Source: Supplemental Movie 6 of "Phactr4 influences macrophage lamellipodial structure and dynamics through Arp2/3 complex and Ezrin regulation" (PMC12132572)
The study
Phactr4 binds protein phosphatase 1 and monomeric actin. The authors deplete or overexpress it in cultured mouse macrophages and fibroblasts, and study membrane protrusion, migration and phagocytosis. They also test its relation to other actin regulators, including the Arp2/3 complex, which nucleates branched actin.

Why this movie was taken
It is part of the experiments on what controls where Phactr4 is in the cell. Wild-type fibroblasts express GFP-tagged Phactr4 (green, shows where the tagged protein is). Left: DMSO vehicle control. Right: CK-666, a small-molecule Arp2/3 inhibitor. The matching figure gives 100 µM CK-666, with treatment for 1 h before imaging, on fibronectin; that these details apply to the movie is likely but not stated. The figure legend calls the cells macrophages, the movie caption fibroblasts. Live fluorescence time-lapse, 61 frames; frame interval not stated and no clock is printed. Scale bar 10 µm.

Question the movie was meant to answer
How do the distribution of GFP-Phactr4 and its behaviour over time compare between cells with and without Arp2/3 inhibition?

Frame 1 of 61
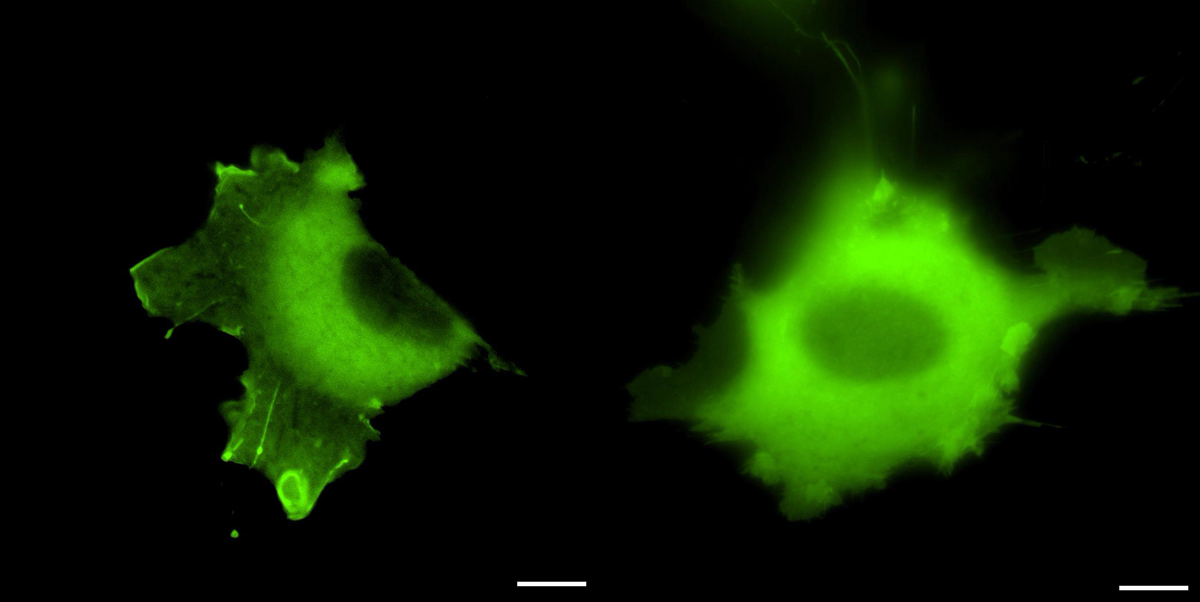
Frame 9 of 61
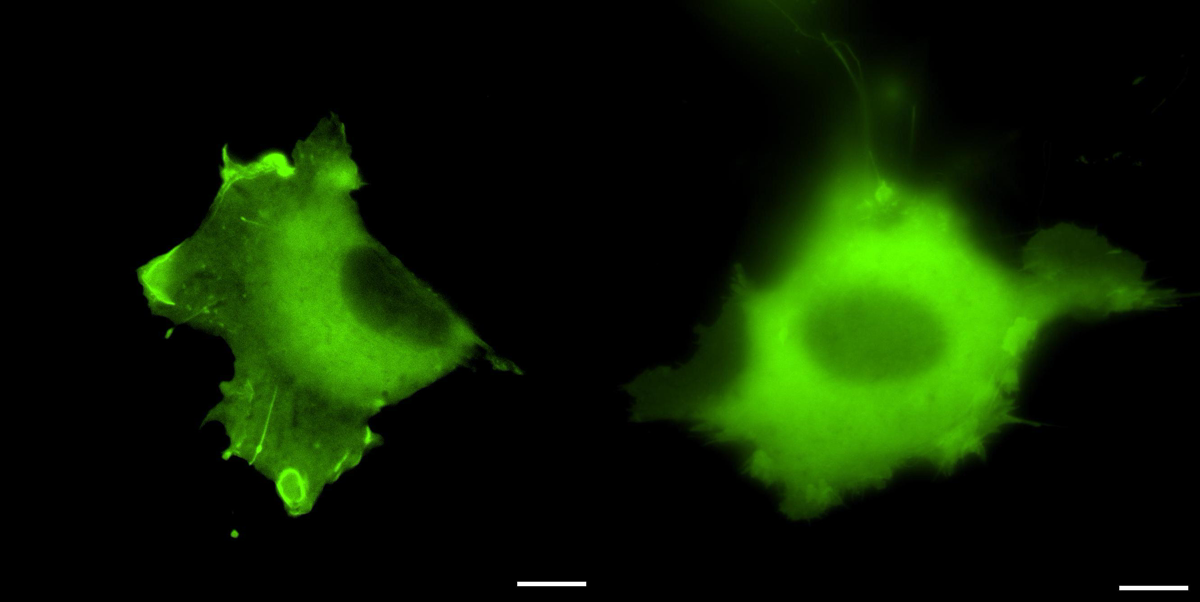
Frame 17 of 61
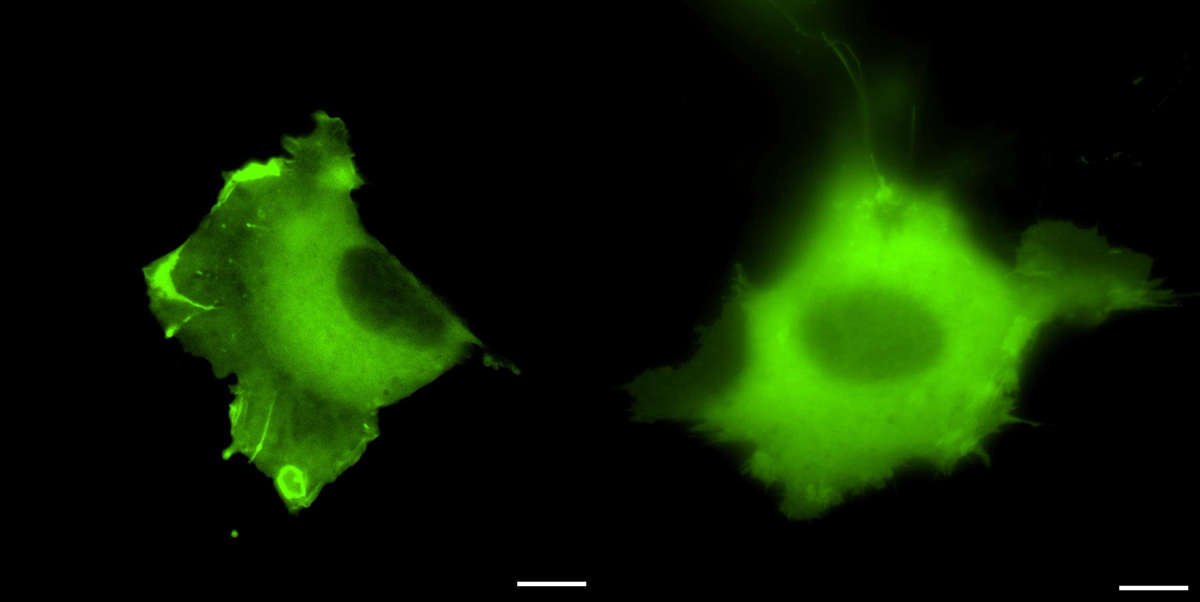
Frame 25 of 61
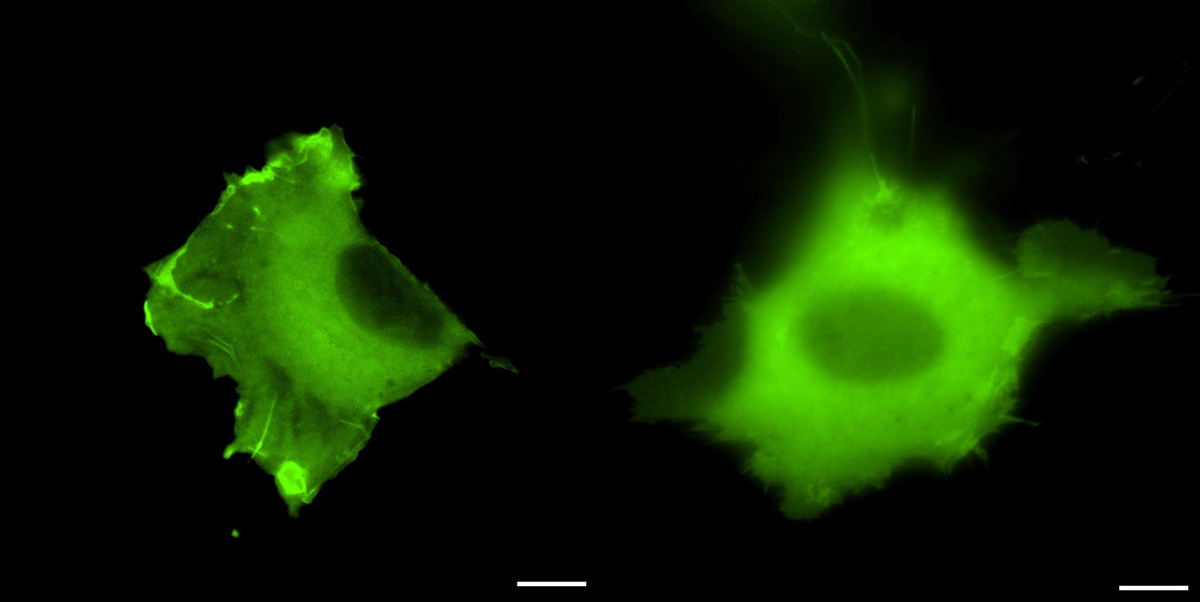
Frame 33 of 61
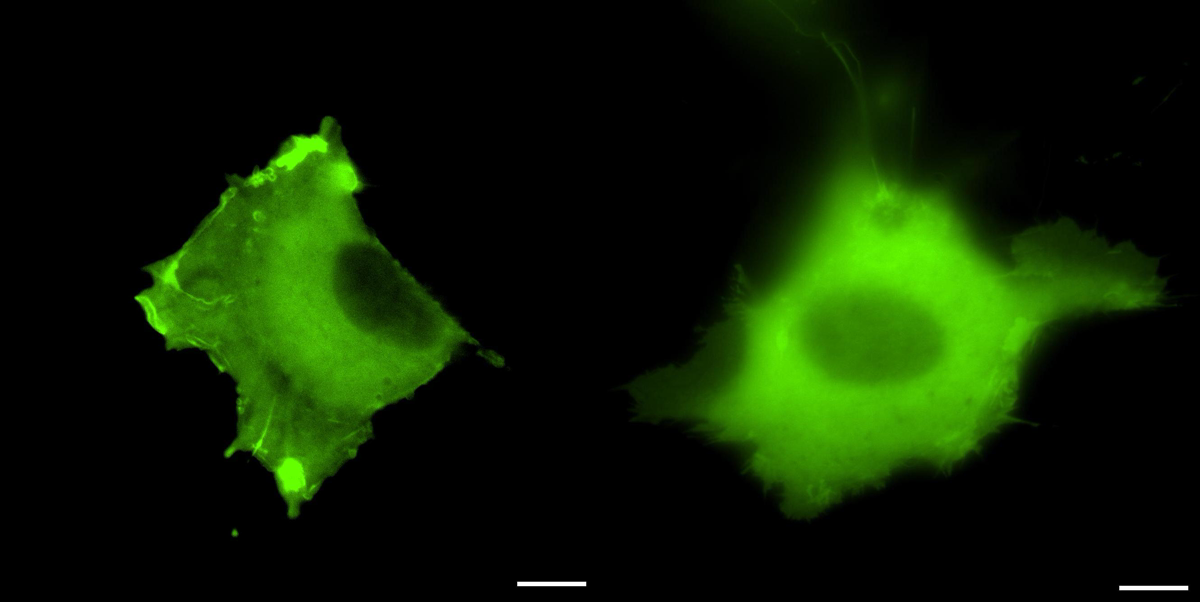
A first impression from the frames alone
The lower ring fills in and drifts slowly toward the cell body, leaving a thin tail at the lobe tip. Seen: the open oval at frames 1-16 becomes a solid GFP-Phactr4 mass by about frames 26-30. The structure moves gradually toward the cell body: it lies outside the close-up at first, enters it around frame 17, and occupies more of it to frame 61. By eye the total drift is about 3-4 µm, while the lobe tip hardly moves and narrows into a tail. This qualifies notes that said there was no inward movement. Inference: retrograde flow or contraction carries a long-lived actin/membrane mass inward. A closing macropinocytic cup that never separates is another reading.

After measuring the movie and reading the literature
Bright Phactr4 ring collapses and retreats inward
In one control fibroblast, one bright ring of tagged Phactr4 at a cell corner closes into a dense clump and creeps about 4 micrometres inward while the corner around it narrows to a thin tail, which looks like the known collapse of a membrane ruffle.

A fibroblast corner that fails to advance can fold its membrane back into a ruffle, which then travels inward. One ring in one control cell of Movie 6 looks like this, with GFP-Phactr4 marking the structure. No actin, membrane or fluid marker and no myosin test is available, so what the ring is and what pulls it remain untested.

The observation holds. An oval ring about 6 by 4 µm starts close to the lobe tip. From frames 12-16 a bulge grows from one wall into the lumen, which is gone by about frame 30. Core brightness climbs from 178 to the display ceiling of 255. The outline shrinks by a third, and signal above background never exceeds its first-frame value, though late values are clipped. Compaction is the simpler reading; added recruitment is not excluded.

The structure moves 4.0 µm toward the cell body: inner edge 3.4 µm, outer edge 4.4 µm, so this is not one side fading. A debris speck stays within about 0.7 pixel.

The tail needs correcting. The broad tip first retracts 1.2 µm by frame 17; then a narrow process re-extends by about as much. The gap behind the mass grows from 1.3 to 5.3 µm mainly because the mass leaves. The lobe narrows, and a bead and a finger at its margin move inward, less far.

Repeats are limited. Of three bright masses in this cell, the left one also moves inward, about 3.5 µm; the top one moves only about 1 µm. Movie 4's one GFP-Phactr4 cell has a bright band that moves inward at 10 of 11 positions along one retracting edge, but no ring filled there. The ring detector was insensitive, so that absence is weak. The CK-666 cell has no compact structure, but it is one thick, defocused cell.

Collapse of a ruffle drawn inward with lobe retraction is most likely (65%); an unseparated macropinocytic cup is a close relative.

The paper reports Phactr4 on retracting edges and ruffle-like structures, and prints this ring in Fig. 5C without comment. Supplemental Figs 4 and 5 show nothing like it. Contracting circular ruffles (PMC5481797) and regulators brightening on retracting ruffles (PMC12752515) are published. This is a real but ordinary event, seen once; only the persistence of the labelled clump is left open.

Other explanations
1. Macropinocytic cup that closes but never separates (about 20%; overlaps the best reading, since cups are collapsing ruffles). For: oval ring about 6 x 4 µm with closing walls. Against: the lumen fills with signal rather than leaving a dark vesicle, and no vesicle leaves through frame 61. Display saturation could hide a small vacuole, so not excluded.
2. Local new accumulation of GFP-Phactr4 as the main cause of filling (about 10%). For: core rises to clipping; disc excess rises about 24% from frame 6 to 26. Against: area shrinks and excess never passes frame 1. Needs unsaturated data.
3. Focus, bleaching, drift or display as full cause (about 3%). Against: debris fixed, continuous two-sided motion, lumen resolved while closing. The solid look after frame 30 is partly saturation.
4. Adhesive structure such as a podosome rosette (about 2%). For: ring shape. Against: it slides steadily with a retracting margin. No marker.

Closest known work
Nearest: PMC5481797 (opened, passages): circular dorsal ruffles contract and collapse, with macropinosomes forming at collapse. Same: ring contraction and closure. Differs: actin waves reversing 5-10 µm from the edge; no Phactr4, no persisting mass or tail.
PMC12132572 (source, opened): same cell and protein; retraction enrichment and inward kymograph bands reported; closure, mass and tail not.
PMC12752515 (opened, passages): GFP-Rap2a accumulates in ruffles as they retract; RhoA-sensor-rich ruffles retract toward the cell centre. Same: a regulator brightening on an inward-moving ruffle. Differs: other protein and cells, no ring.
PMC8355319 (opened, passages): in macrophages, a circular ruffle starting at the cell edge constricts to a central location. Differs: larger, CSF-1-stimulated, PI3K and membrane probes.
PMC11507850 (review, opened, passages): ruffles fold backward and move centripetally (citing Borm 2005, not opened).
PMC5730206 (not opened; abstract in search): IQGAP1 in retracting areas of melanoma cells.
Left as new: only that the GFP-Phactr4 label stays on a closed, compacted ring for about 30 frames in one cell.

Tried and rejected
Stage drift (debris fixed). Drift from outer-rim dimming (inner edge moves 3.4 µm). Bleaching as cause (debris dims while core brightens). A stationary tip as stated: it retracts, then a thin process re-extends. Nucleus as reference: segmented area grew 24%. Template tracking of body-texture peaks wandered. Phase correlation kept only as a rough guide; its synthetic control under-read. Automated ring search found no repeat, but misses the known ring after frame 9, so its zeros count little. Movie 3 cannot test filling.

